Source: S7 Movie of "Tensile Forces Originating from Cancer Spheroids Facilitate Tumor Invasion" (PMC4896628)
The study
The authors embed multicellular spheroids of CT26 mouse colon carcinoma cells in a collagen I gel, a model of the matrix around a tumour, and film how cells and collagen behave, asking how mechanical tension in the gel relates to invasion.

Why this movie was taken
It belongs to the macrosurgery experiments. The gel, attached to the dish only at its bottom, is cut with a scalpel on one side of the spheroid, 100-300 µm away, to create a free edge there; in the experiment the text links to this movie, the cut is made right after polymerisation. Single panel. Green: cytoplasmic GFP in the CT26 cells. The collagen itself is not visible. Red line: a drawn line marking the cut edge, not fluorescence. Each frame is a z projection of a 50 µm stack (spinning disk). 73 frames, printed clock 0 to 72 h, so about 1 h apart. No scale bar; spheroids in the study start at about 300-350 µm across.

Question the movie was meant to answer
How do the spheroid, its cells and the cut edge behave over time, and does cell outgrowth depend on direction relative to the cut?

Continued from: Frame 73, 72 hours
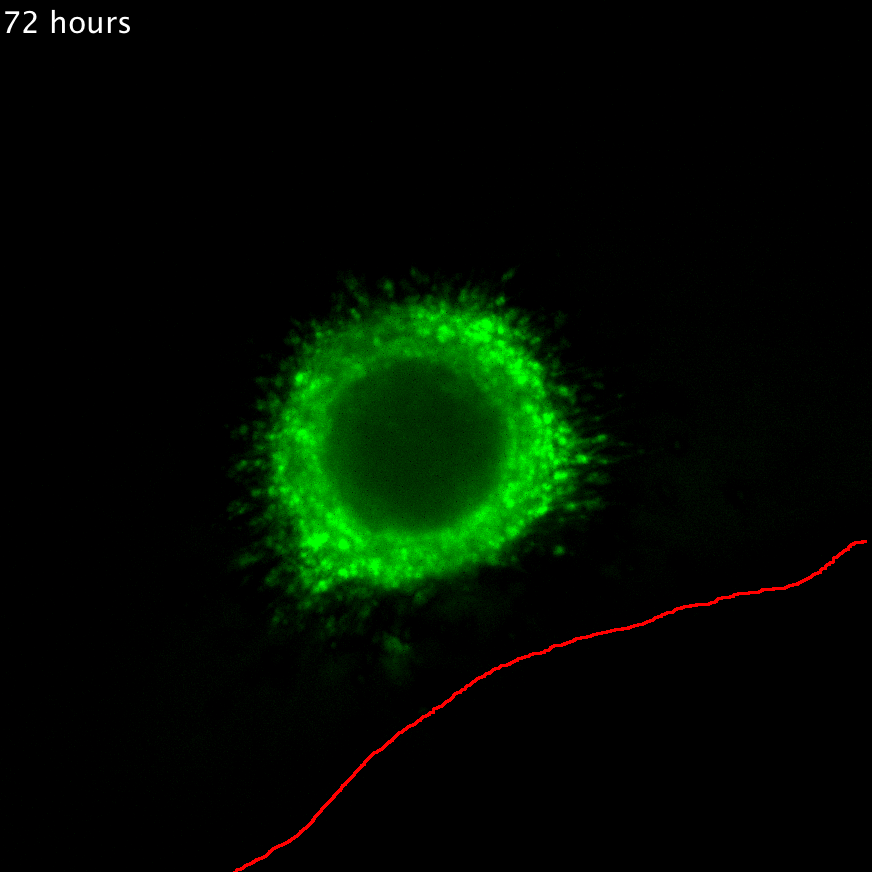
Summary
CT26 cells behave as a cohesive, growing mass whose outer cells later invade the collagen. At 0 h they form a compact spheroid with a smooth border. Early swelling, then slower growth probably driven by proliferation, widens it about 14% by 15 h and nearly 30% by 42 h, while the core dims inside a bright rim. From 9-12 h, cell-sized dark spots, some with dim GFP centres, appear in the gel's haze. They are probably the first single invaders, and by 24 h they lie toward the cut as well as beside both flanks. Fine GFP-bright spikes appear from about 38 h and become sustained radial strands after about 46 h. By 60-72 h, files of cells leave both flanks, the far side and especially the shoulders at the ends of the cut-facing border, while the stretch directly facing the cut stays flat and sparse.

The free edge retracts slowly under hourly scatter. After an early outward jump that is probably tracing, its part opposite the spheroid stays put for about a day, moves some 20 µm inward around 25-33 h, and then mainly after 50 h. It ends about 90 µm inward of its 1-15 h position, or about 70 µm after allowing for the spheroid's own shift away from the cut. Cell traction drawing in the compliant gel probably explains this, but collagen and forces are not visible.

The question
Partly answered. The spheroid grows, then invades unevenly, and the cut edge is drawn toward it and bows inward persistently from about 50 h. The gap falls from about 250 µm in the first hours after the jump (200 µm at 0 h) to 150 µm, mostly by movement of the edge, because the cut-facing border hardly advances. Bright outgrowth does depend on direction: it is weakest directly facing the cut and strongest at the two shoulders beside it, with the far side intermediate. Early dim cells toward the cut show that migration there is possible. An uncut CT26 spheroid filmed in the same study sheds cells all around from 12 h, which supports an effect of the cut, but that is a different gel and imaging mode. Low tension near the free edge fits both results; one cut spheroid without visible fibres cannot establish the cause.

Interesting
1. The edge begins to move inward around 25-33 h, before bright strands are sustained. The intact spheroid, or the dim cells outside it, may already pull the gel. Beads around the uncut CT26 spheroid move inward from the first hours, and fibrosarcoma spheroids exert large contractile forces before invasion (PMC4791242). Confidence is moderate, given the hand-drawn line and possible drift; the gel's haze boundary beside the spheroid moves inward too, but only about 20 µm. Beads in this gel and myosin inhibition with blebbistatin would test this.

2. The cut-facing border stops advancing after about 42 h and flattens between two cell-rich shoulders. Fibres lying parallel to the edge could explain this, since invasion from spheroids is much weaker across tangential than along radial fibres (PMC8887745), but cohesion may also differ locally. The shape is clear; the cause is uncertain. Collagen reflection or second-harmonic imaging, with cuts at varied distances and uncut controls, would distinguish these.

3. The dim core becomes sharply bounded and enlarges until about 57 h, while the bright rim keeps a depth of probably 80-90 µm, nearer 100 µm with the fringe by 72 h. Limited oxygen or nutrients may restrict healthy cells to this shell, but light loss could mimic it; the centre of the uncut spheroid also darkens in transmitted light as it thickens. The dimming is certain; its biological origin is not. Hypoxia, proliferation and death markers on cleared spheroids or sections would test this.

